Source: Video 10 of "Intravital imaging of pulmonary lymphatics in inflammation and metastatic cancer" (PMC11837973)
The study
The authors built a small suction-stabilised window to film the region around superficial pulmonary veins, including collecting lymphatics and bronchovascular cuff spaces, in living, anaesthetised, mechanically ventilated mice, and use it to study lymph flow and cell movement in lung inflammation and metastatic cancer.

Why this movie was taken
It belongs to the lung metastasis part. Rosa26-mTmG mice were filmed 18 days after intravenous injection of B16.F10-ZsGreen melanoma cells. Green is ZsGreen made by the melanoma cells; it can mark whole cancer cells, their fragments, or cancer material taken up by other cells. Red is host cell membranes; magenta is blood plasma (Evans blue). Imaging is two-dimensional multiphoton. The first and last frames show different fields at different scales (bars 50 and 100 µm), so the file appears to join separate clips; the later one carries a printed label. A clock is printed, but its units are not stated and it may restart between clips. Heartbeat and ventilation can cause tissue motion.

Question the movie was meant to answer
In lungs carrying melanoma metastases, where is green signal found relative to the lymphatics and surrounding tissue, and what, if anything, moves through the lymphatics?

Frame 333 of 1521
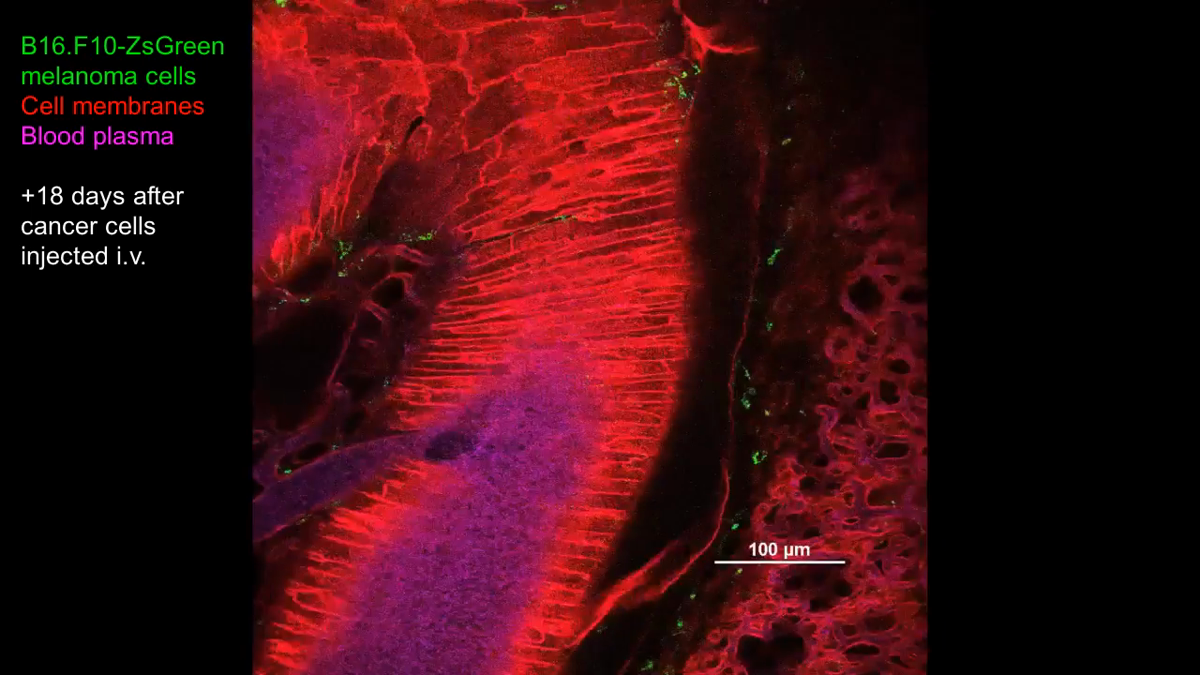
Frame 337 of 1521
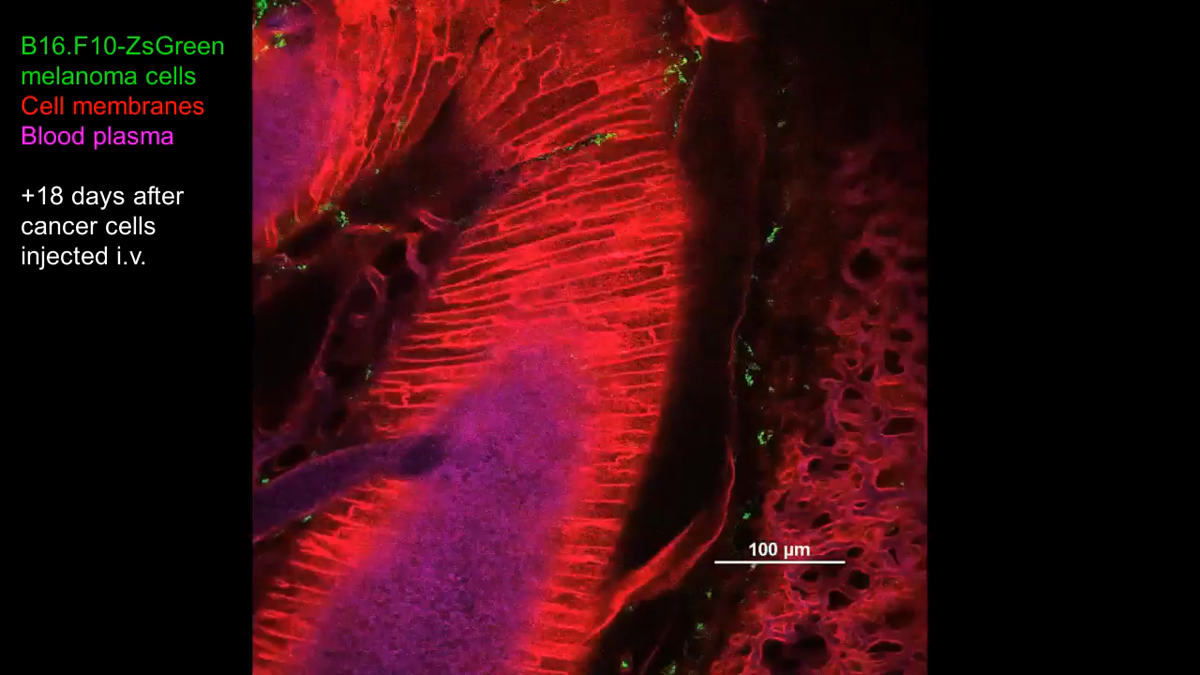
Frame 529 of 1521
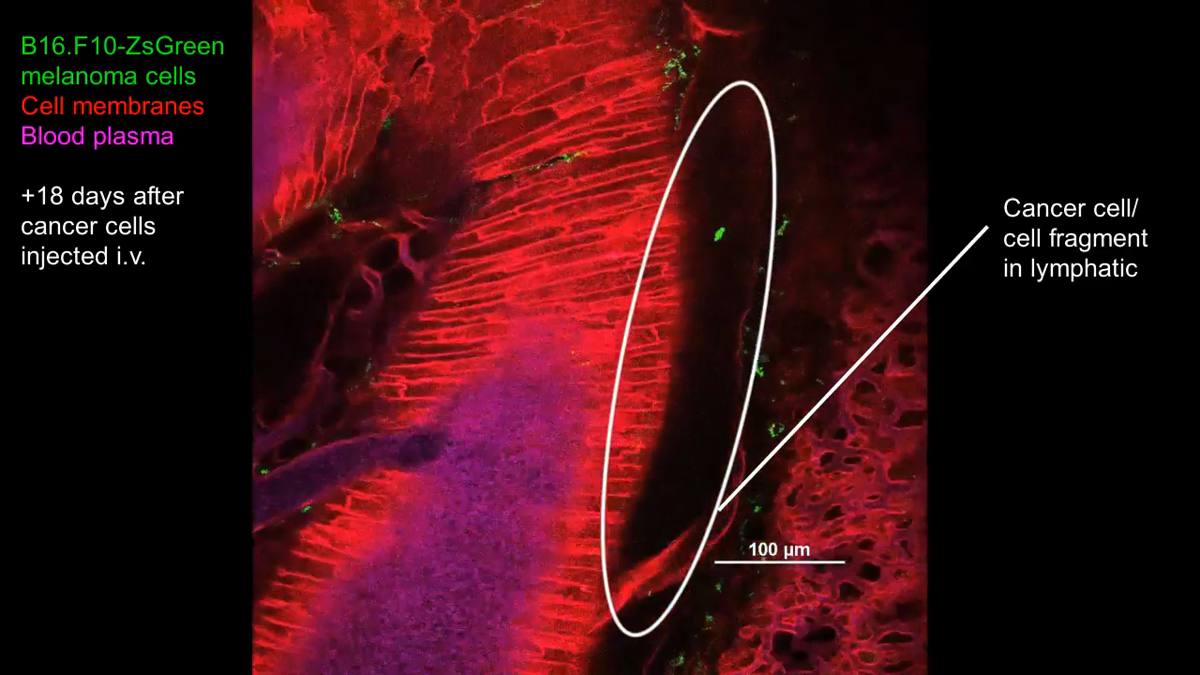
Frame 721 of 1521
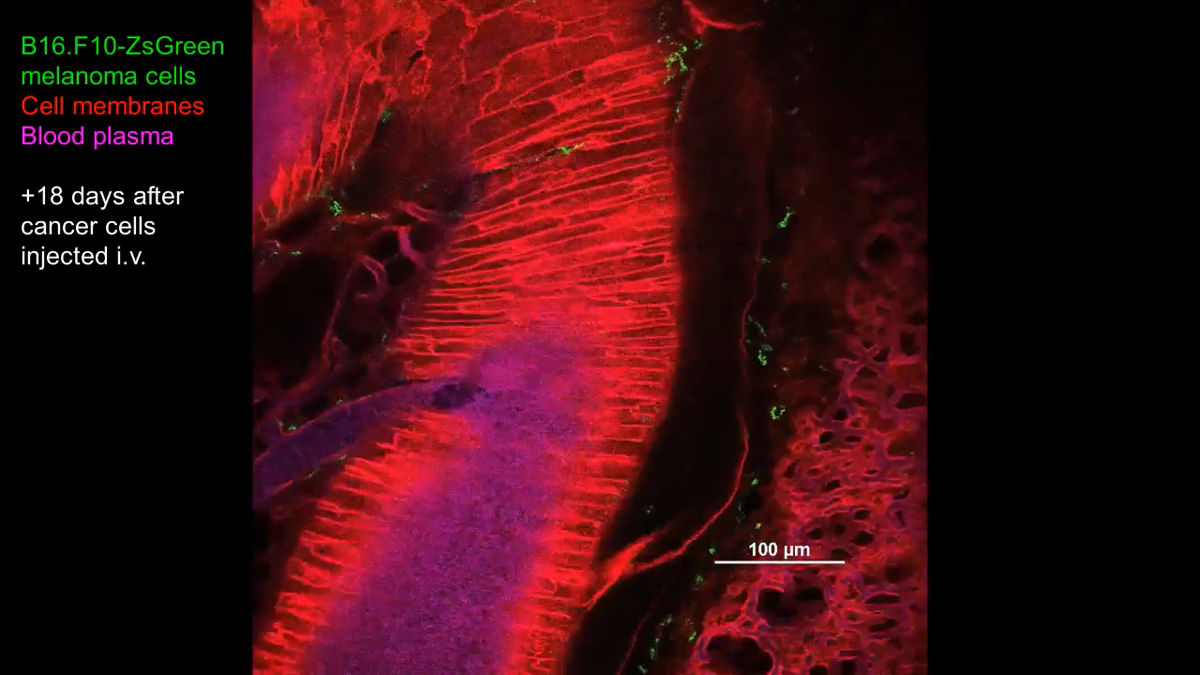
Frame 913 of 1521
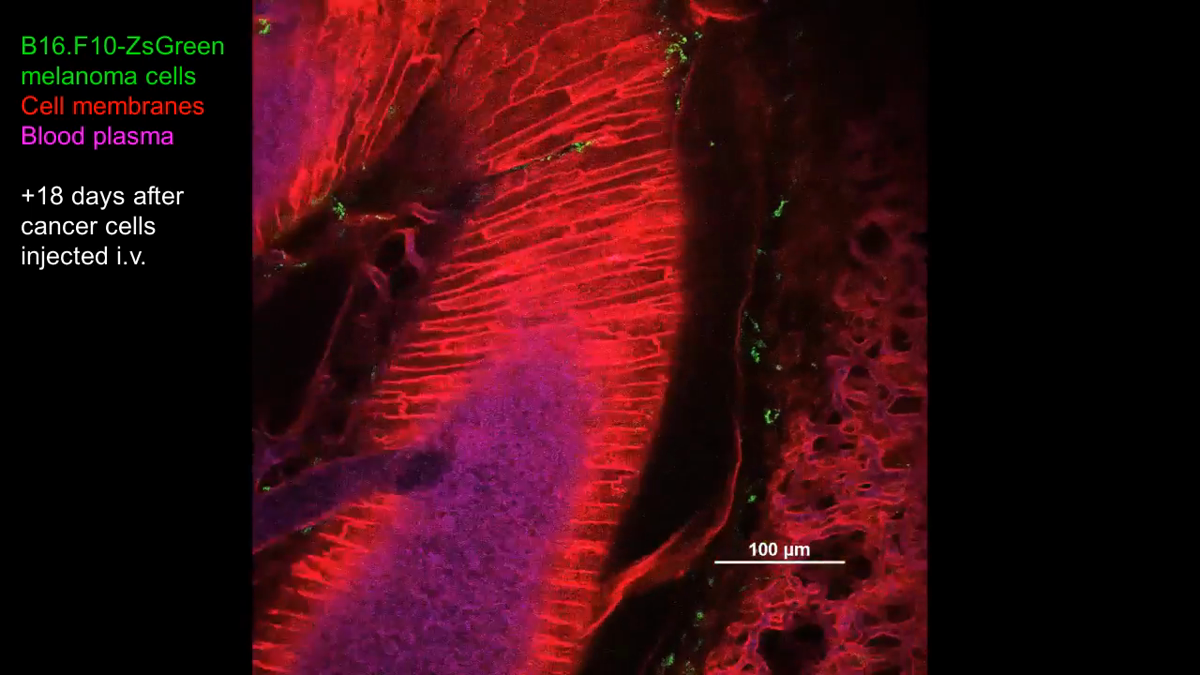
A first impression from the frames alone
Lymph transport slows several-fold for one tiny tumour speck, although the vein keeps the same cyclic motion. Seen: two very different travellers, a membrane-rimmed leukocyte (frames 391 to 435) and a bright ZsGreen body without a clear rim (478 to 522), each gain about 220 µm in 44 frames. The tiny speck gains only about 30 µm in each of 739-782 and 782-826, then about 80 µm in 826-869. In those frames it lies near mid-lumen in the plane, which weakens my earlier idea that it rode a slow layer near the wall, although its depth is unknown. The vein shifts through a similar range throughout. Known: small passive bodies follow the fluid around them. Inference: net lymph flow varied several-fold while the external cyclic motion looked unchanged. Something other than ventilation or heartbeat amplitude, such as lymph supply, valve leak or downstream pressure, may therefore set net transport. This is a guess from one slow body.

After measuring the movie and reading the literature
One drifting speck nearly stalls while breathing continues
In a lymph vessel of a cancer-bearing mouse lung, one tiny green speck out of nine bodies tracked almost stopped for a few breaths just past a valve and then moved on, although the tissue kept the same breathing motion.

The decisive test is missing. To say that lymph flow fell, one needs two bodies, or a tracer, in the vessel together during the slow interval, with depth. Only one body was there, and imaging is 2D.

What is seen: bodies carried in lymph draw clean tracks along the vessel. One of nine tracked, a speck near the resolution limit, nearly stalls. With breathing fitted out it moves at 8±7 µm/s in frames 739-782, then 26±9, 48±9 and 100±8. On the stretch just beyond the valve it makes 18±2 µm/s; 6 of 6 other bodies make 46-86. The clip times itself: wall motion repeats every 14.62 frames, and the Methods' 125 breaths/min at 30.3 frames/s predict 14.5. Breath excursion beside the vessel stays at 20-21 µm and a second rhythm at 7-8 µm between frames 575 and 1285. Printed labels prevent the same check during the two earliest transits.

What speaks against a simple flow change: all bodies are slower near the valve. Further on, the speck's 71±6 µm/s is matched by one leukocyte (59±15) filmed in the supposedly fast epoch; the other six make 106-203. Two bodies seen together in frames 1234-1249 differ 2.3-fold. One body can therefore misreport flow.

What speaks for it: the speck was mid-lumen in the plane and stayed in focus in 78 of 80 window frames. Another body at the same in-plane point left sooner. In frames 1204-1219 three neighbouring bodies agreed within 1.6-fold. Size is an unlikely cause: one similarly small body went at 122±14 µm/s (n = 1, partly unlinked).

I put lower net flow at about 50%, a slow or recirculating pocket behind the valve at about 38% (a published model shows such zones), and a brief tether at about 7%. The reader's causes (supply, valve leak, downstream pressure) are untested; valve opening was not readable.

The source paper gives no speeds for melanoma lungs (Figure 6; Figure S4). In LPS lungs it already shows sawtooth tracks, speeds of 25-500 µm/s, and flow uncoupled from ventilation. Mouse hindlimb lymph is known to pulse far more slowly than breath or heartbeat. No other movie repeats it securely.

So this is a real but single-body event within the known range, of modest interest.

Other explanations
1. Slow layer or recirculating pocket behind the valve, at a depth or streamline not resolved (about 38%). For: the near-stall is confined to the wide stretch beyond the leaflets; all bodies are slower there; the speck shifts in x from 121 to 172 as it leaves, although the channel also curves that way; simultaneous bodies can differ 2.3-fold; a model shows recirculation near lymphatic valves. Against: mid-lumen in the plane, steady focus, and another body at the same in-plane point left faster.

2. Transient tether or adhesion (about 7%). For: it swings as far as the wall during the stall (20.3 against 19.6 µm). Against: mid-lumen in the plane; stagnant lymph would do the same.

3. Size effect (about 3%). Against: one similarly small body was about 4 times faster (n = 1).

4. Changed frame interval, splice or ventilation (under 2%). Against: checks.

5. Position along the vessel alone: real, and inflates the within-track acceleration, but does not explain the near-valve deficit against 6 of 6 bodies.

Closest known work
PMC11837973 (source, opened) is nearest: same vessels and method; ventilation-coupled and ventilation-independent flow, and a 20-fold range of cell speeds after LPS, which already contains the speck's 18-100 µm/s. Left as new: one slow passage, within one melanoma-lung clip, at unchanged ventilation.
PMC4932526 (opened, passages): Doppler OCT in mouse hindlimb; lymph flow pulses every 19.8 s on average, much longer than breath or heartbeat, and some records oscillate with little net transport. Same idea; differs in contracting limb vessels.
PMC11141778 (opened, passages): computed cell transit past lymphatic valves with recirculation and pauses; supports rival 1; model with contracting walls.
PMC11430110 (preprint of the source) and PMC7763507 (review of lymph propulsion): abstracts seen only.

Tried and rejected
Phase correlation on the striped red channel locked onto the stripes; replaced by template matching of immobile green cells. The automatic track 'D1185' alternated between the leader and its companion, and 'd1230' mixed a small body with a rimmed leukocyte, so their gate values in checks are dropped in favour of the separated tracks of a check. Those are partly hand-linked; in a check the 'leader' and 'companion' labels are ordered by y, so they swap when one overtakes the other after frame 1240, and their far-stretch values are less certain. Automatic wall finding latched onto bright bodies (false fractions near 0.93); only the speck's valid values are used. Lumen width agrees between slow and fast epochs within about 5 µm at y 350-510 but failed at y 150-250. Valve opening could not be scored at every third frame. The Video 2 line search had a high null. A check gave no output. The main movie's first clip was inspected but not tracked.

